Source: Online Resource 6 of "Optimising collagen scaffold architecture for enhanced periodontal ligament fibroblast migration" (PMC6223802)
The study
The authors make freeze-dried, cross-linked type I collagen scaffolds that differ in pore size, pore wall alignment and width of the transport pathways, and test how human periodontal ligament fibroblasts move in them.

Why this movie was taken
It is one of six time-lapse movies used to track single cells in the seeding plane. Primary human fibroblasts carrying a red fluorescent label (CytoLight Red lentivirus) were seeded on a scaffold, kept overnight, turned seeded side down and imaged on a confocal microscope at 37 °C. Red is the labelled cells; the grey image, probably bright field, shows the scaffold. The frame label is "Scaffold 5a", a code the paper does not explain; from the file order it is probably one of the two imaging planes of an anisotropic scaffold (A2), but this is unsure. One image every 2 h; the printed clock runs from 0 to 46 h (the text says 42 h). Scale bar 100 µm.

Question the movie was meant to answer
How do individual fibroblasts move in this scaffold: how far, how fast and in what directions?

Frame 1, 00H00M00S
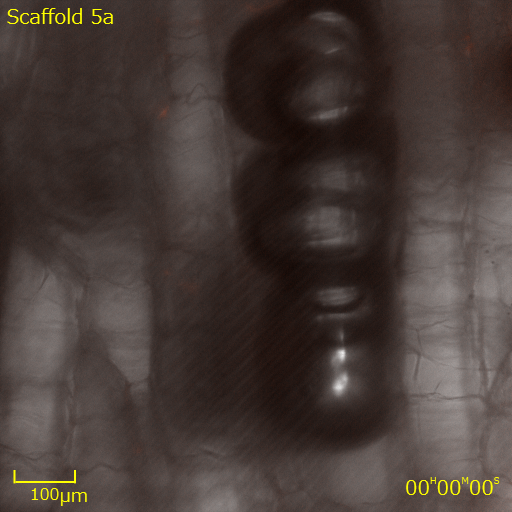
Human periodontal ligament fibroblasts have spent a night in a freeze-dried type I collagen scaffold, and the question is how its walls guide them. In the body these cells build and pull on the collagen fibres that anchor tooth to bone. On collagen generally, fibroblasts grip through integrins such as α2β1, push out an actin-driven front, and contract with myosin to bring up the rear. Because their attachment sites are confined to the pore walls, wall direction and pathway width should shape their routes; tracking labelled cells will test this.

Here the walls run mostly parallel, with long pores roughly 100 µm across and thin strands crossing some of them, which fits an aligned scaffold. Only a few labelled fibroblasts show, as faint, small spots about 10–30 µm across: one beside a pore wall, a dim pair in the shaded region below it and a weak signal across the scaffold. Their outlines are too blurred to tell whether they are rounded or spread, and cells deeper in the scaffold could be missed. The large dark, round-ended bodies filling one channel are probably trapped air; if so, fibroblasts could not crawl through that space, only along wetted collagen around it. One frame cannot yet show movement.

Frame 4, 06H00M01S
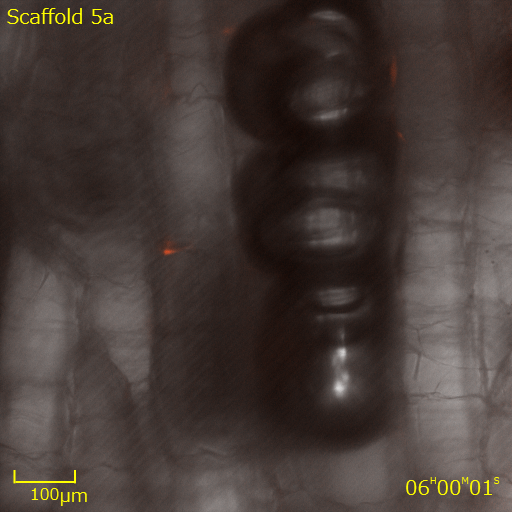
The fibroblasts are attached and probing the collagen, mostly remodelling their shape rather than travelling far. About 30 µm along the wall from the nearer of the dim pair, a cell comes into focus by 4 h as a bright, compact body; a thin process already runs roughly 40 µm out along a crossing strand. By 6 h the process has thickened into a taper of similar reach, while the body has moved less than 10 µm. Probably actin-driven extension is using the strand as a foothold and testing its grip before myosin pulls the body along.

The cell beside the wall elongates toward another crossing strand by 2 h, shifting only about 10 µm, then fades to a diffuse signal by 6 h. Farther along that wall, the brightest cell at 2 h points into the pore, turns closer to the wall direction by 4 h with a shift of about 10 µm, and is gone by 6 h. Both probably leave the focal plane.

Next to the presumed air, a slanted cell at 4 h and a wall-parallel one about 40 µm away at 6 h could be one fibroblast turning along the wall at about 20 µm/h, but 2 h gaps leave its identity unsure. In-plane tracks will miss movement in depth.

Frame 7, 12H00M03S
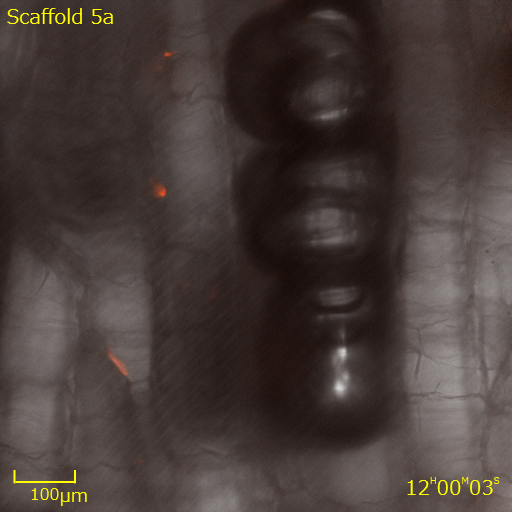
The fibroblasts now switch footholds, and one shows how wall geometry can set cell direction. In the wedge-shaped pore, a faint signal lies along the straight wall at 8 h. By 10 h a fibroblast about 70 µm long spans from that wall to the oblique one, and by 12 h it lies along the oblique wall as a spindle of about 60 µm. Its end on the oblique wall barely moved, so the cell probably let go of its adhesions on the straight wall, and myosin tension drew that end across. It has reoriented more than it has migrated.

The cell with the cross-pore process holds its place until 10 h, when branches or a second cell appear beside it. By 12 h that site is empty and a compact, blunt cell with a faint tail sits about 100 µm along the wall. One cell would have moved at roughly 50 µm/h. But at 8 h a diffuse signal already lay between the two sites, about 35 µm from where the blunt cell appears, so a neighbour rising into focus is at least as likely. Farther along the same wall, another compact cell sharpens at the foot of a crossing strand by 12 h. The cells beside the presumed air vanish by 8 h, so the suggested turn there stays unconfirmed.

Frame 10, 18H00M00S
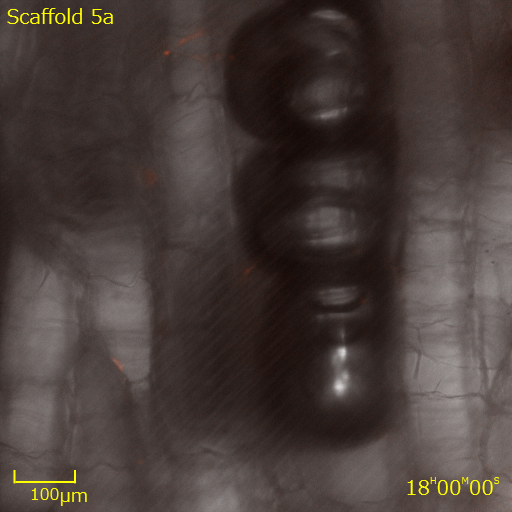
The fibroblasts alternate between holding position and extending, more than they travel steadily. Farther along the wall from the blunt cell, a fibroblast stays compact through 16 h. By 18 h only a small bright spot remains there, and a separate thin streak about 50 µm long lies out across the pore, its far tip some 65 µm from the spot. The streak may be a long process whose base is out of focus, or part of another cell.

The blunt cell barely moves until 14 h, then blurs and by 18 h appears about 45 µm away, behind the pore wall. It probably moves in depth and sideways together, at roughly 25 µm/h if it is one cell. In the wedge, the spindle is missing at 14 h, when a faint, wall-parallel cell shows about 110 µm away. At 16 h a bright cell about 70 µm long lies on the oblique wall again, one end forked near the strand at the pore's narrow tip. One cell shuttling would need 55–65 µm/h, so movement through the focal plane or two cells is likelier. By 18 h only a sliver about 30 µm long is left on that wall, with less than a tenth of the signal: most of the cell has left the plane, or it has gone and left a piece behind. Beside the presumed air, a small cell holds its place from 16 to 18 h.

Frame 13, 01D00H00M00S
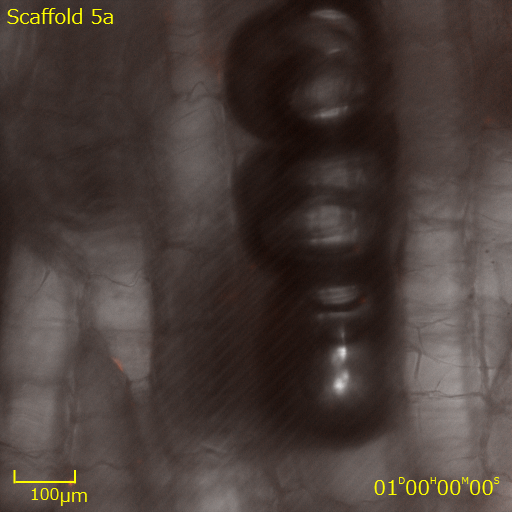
The fibroblasts largely slip out of the focal plane: about five clear cells are in view at 18 h but only one or two from 20 to 24 h. The walls and strands stay sharp, so the cells rather than the plane have probably moved.

One cell may have crossed its pore and taken up the opposite wall. By 20 h the bright spot on the near wall is gone and a faint signal remains only near the streak's far end. By 22 h a diffuse signal lies about 50 µm on, near the presumed air, and at 24 h a faint streak runs along that wall. If this is one cell, the spot could have been its rear, released as myosin pulled it forward; fibroblasts on flat surfaces do move discontinuously, with abrupt retraction of a narrow rear (PMC10881163). It would have covered about 25 µm/h from 20 to 22 h, then slowed. A second faint cell was already near that wall at 18 h, so the crossing stays unproven.

The sliver on the wedge's oblique wall stays within about 5 µm and keeps the same size and signal. It is firmly attached, but whether it is the edge of a living cell or a remnant is open. The blurred blunt cell disappears by 20 h and the small cell beside the air fades, so death or departure cannot be told from movement in depth.

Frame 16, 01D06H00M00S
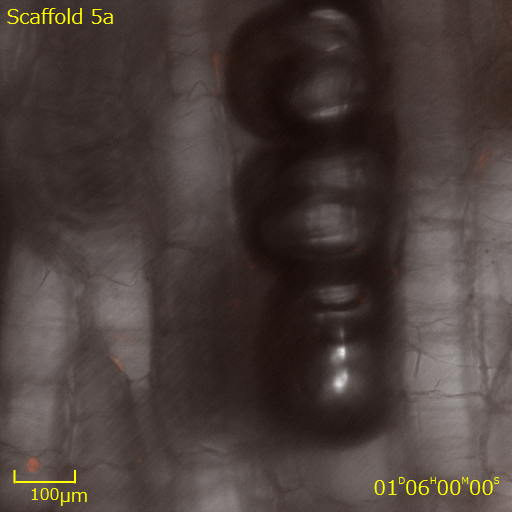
A fibroblast in the pore next to the wedge-shaped one, beside a crossing strand, has probably let go of most of its grip. At 28 h it comes into view with an angular outline and a short point, and by 30 h it is a smooth ball about 25 µm wide in nearly the same place. Rounding for division, detachment or early death would all fit; daughters or fragments would help tell them apart.

The sliver on the wedge's oblique wall is unchanged. At 28 h a brighter, compact cell lies about 50 µm away toward that wall's other end, and is gone by 30 h. A whole cell can thus come and go here within 2 h while the sliver stays.

Beside the presumed air, a fibroblast stays within roughly 15 µm while it reshapes. It is compact with a short tail along the wall at 26 h, blunt at 28 h, and by 30 h has a body with a thin tail, about 70 µm long in all, along the wall. The signal just past the air border at 28 h is probably an image of the cell formed by the air surface, not a process. Probably protrusion followed the wall, so the wall set its axis without yet driving travel. Across the scaffold, a compact cell at 26 h and an elongated one about 95 µm away at 30 h would imply 24 µm/h, if they are the same cell.

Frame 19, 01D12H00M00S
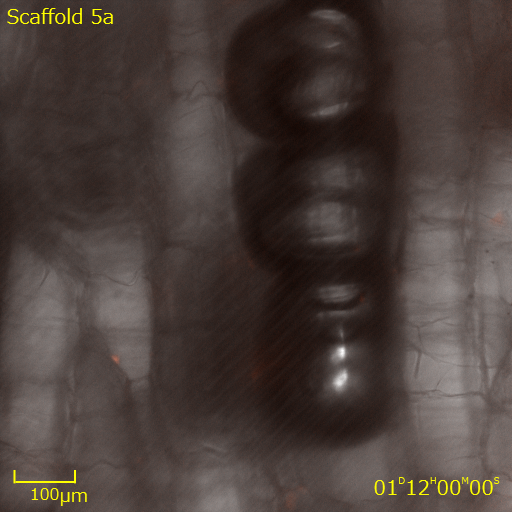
The rounded fibroblast has probably regained its grip. Its ball is gone by 32 h, and a single curved cell about 80 µm long lies along the crossing strand roughly 30 µm away, leaving the plane or field by 34 h. If it is the same cell, respreading argues against death; no second daughter or fragments appear, so division is neither shown nor excluded.

On the wedge's oblique wall the sliver changes at last: by 34 h its lower end has drawn up about 15 µm, and by 36 h it is a compact body about 20 µm long. Its total signal hardly changes, so it contracted rather than sank out of focus, probably as adhesions at that end released under tension. This fits living, contractile material, though a passively recoiling remnant is possible. On the straight wall, another cell shifts about 30 µm between 32 and 34 h, roughly 15 µm/h, then fades.

Beside the presumed air, the long cell curves at 32 h so that its lower end meets a crossing strand, sits compact about 20 µm off the wall by 34 h, then fades: its grip on the wall was temporary. Across the scaffold, the elongated cell sharpens and slants along a wall, moving no more than about 30 µm from 30 to 32 h and 15 µm by 34 h. A blurred signal about 85 µm away at 36 h would need 40 µm/h, so two cells are likelier.

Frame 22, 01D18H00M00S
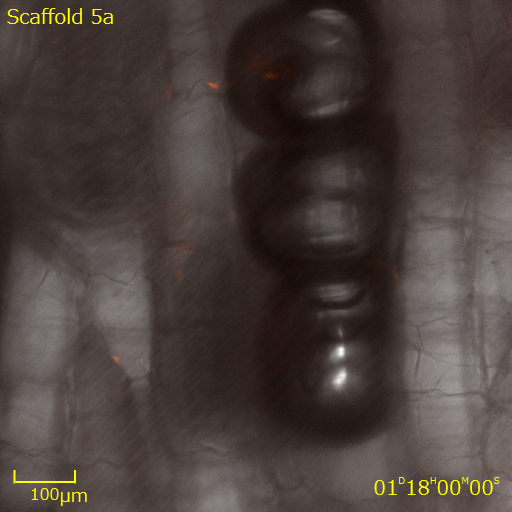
A fibroblast at a pore wall shows how these cells can test two routes at once. At 40 h it is bright and branched, with one arm about 65 µm long along the wall and a thinner one about 75 µm long reaching across the pore. Probably actin drives both protrusions, and the arm with firmer integrin grip would win; but by 42 h the cell is gone, so the choice is unseen. The diffuse signal farther down the wall was already there at 40 h, so it need not be this cell. Part of it is a compact spot that keeps its place through 42 h.

On a kinked crossing strand beside the presumed air, a blurred cell shifts about 15 µm and sharpens by 40 h, then stays put and tapers into the pore along the strand by 42 h, probably using it as a foothold. At the strand where the rounded cell had spread, a bright, forked cell shows again at 40 h, about 10 µm from the earlier one, and is gone by 42 h: one cell dipping in and out of the plane, or a second using the same strand. The small body on the wedge wall remains stationary, so pulling in its end did not start travel.

Signal now appears within the presumed air's outline. Weak spots just inside its border pair with the strand cell and are probably images formed by the air surface; the brighter signal deeper in may also be one, or a cell above or below. In another scaffold of this study, a sharply outlined fibroblast lay across such a dark body, so the outline does not reliably mark where cells are excluded.

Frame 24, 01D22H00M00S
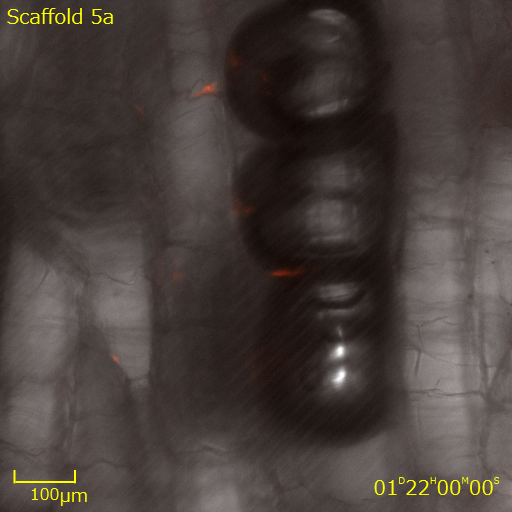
One fibroblast advances along a crossing strand while its neighbours mostly hold and reshape. The cell on the kinked strand is still at 44 h, then by 46 h has moved about 13 µm along the strand into the pore and lengthened to over 40 µm. Its taper points into the pore throughout, so it keeps its direction, probably by protruding along the strand and drawing its rear after it.

Down the near wall, a thin, curved process about 70 µm long reaches toward the presumed air at 44 h. By 46 h it is gone and a blurred, branched signal straddles the air border about 70 µm beyond its tip. A crossing cell would need roughly 35 µm/h, but the compact spot at the base of the process has not moved since 40 h and is still there at 46 h. So the process more likely retracted or left the plane, and the branched signal is probably another cell, partly imaged by the air surface; a second, crossing cell is not excluded.

A spindle about 55 µm long appears between two air bodies by 44 h and stays within about 10 µm, across the wall direction, probably on a crossing strand or septum. The small body on the wedge wall remains in place.

Over 46 h, these cells mainly paused, extended and re-anchored. Walls and strands often set their axis, but sustained travel along the walls was not shown, and movement in depth limits any speed estimate.

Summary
Periodontal ligament fibroblasts move through this collagen scaffold by gripping, extending and letting go, with walls and crossing strands as footholds. Integrin adhesion, actin protrusion and myosin contraction probably drive this, but only the label is imaged. At 0 h a few faint cells show. By 4 h one has a process of about 40 µm along a crossing strand, and by 6 h its body has barely moved. In the wedge-shaped pore, a fibroblast spans two walls at 10 h and lies along the oblique one by 12 h. A bright cell is there again at 16 h, but from 18 h only a small attached sliver remains, which contracts by 36 h and holds its place to 46 h. Between 18 and 24 h most cells leave the plane; an apparent pore crossing then may be one cell pulling up its rear, or different cells. In a neighbouring pore a cell rounds by 30 h and probably respreads along a strand by 32 h. At 40 h one fibroblast extends arms along and across the wall, but is gone by 42 h. By 46 h a cell advances along a kinked strand, and several signals lie near the presumed air.

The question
The movie answers partly. Short steps look most secure: about 30 µm along the straight wall at 32–34 h (15 µm/h), and about 15 µm on the kinked strand by 40 h and again at 44–46 h (7 µm/h each). Longer moves of 50–100 µm, implying roughly 25–50 µm/h (10–12 and 18–24 h), depend on uncertain identities. The apparent crossing at 44–46 h is unlikely to be one cell, because the spot at its base stays put. Cells orient along walls, across pores and along strands; no dominant direction is established. The 2 h gaps, similar cells and movement in depth prevent reliable whole-path distances and speeds, and one scaffold cannot show the effect of architecture.

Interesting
1. A sliver about 30 µm long stays on one wedge wall for 28 h after the 16 h cell's signal falls about 15-fold there. It may be the in-focus edge of a living cell, which its contraction at 32–36 h would fit, or a piece left behind. Confidence is high for the residence, low for the cause. Z-stacks with a nuclear stain, a viability dye and labelled paxillin would separate these.

2. Several signals appear at or within the presumed air's outline late on, including a spindle between two bodies at 44–46 h. Weak spots just inside the border match a cell just outside it, so the air surface probably forms images of cells; some signals could still be cells above or below. Confidence is moderate for the images, low for any gathering of cells. Degassed and undegassed scaffolds could be compared in z-stacks.

3. Crossing strands keep their place in the scaffold for 46 h despite attached cells: the whole field drifts about 6 µm, and the strands stay within about 1–2 µm of it. Cross-linked collagen may resist their pull, unlike soft collagen gels, which fibroblasts commonly contract. Confidence is moderate that large deformation is absent; small strains would be missed. Embedded beads, myosin inhibition and lower cross-linking would test this.

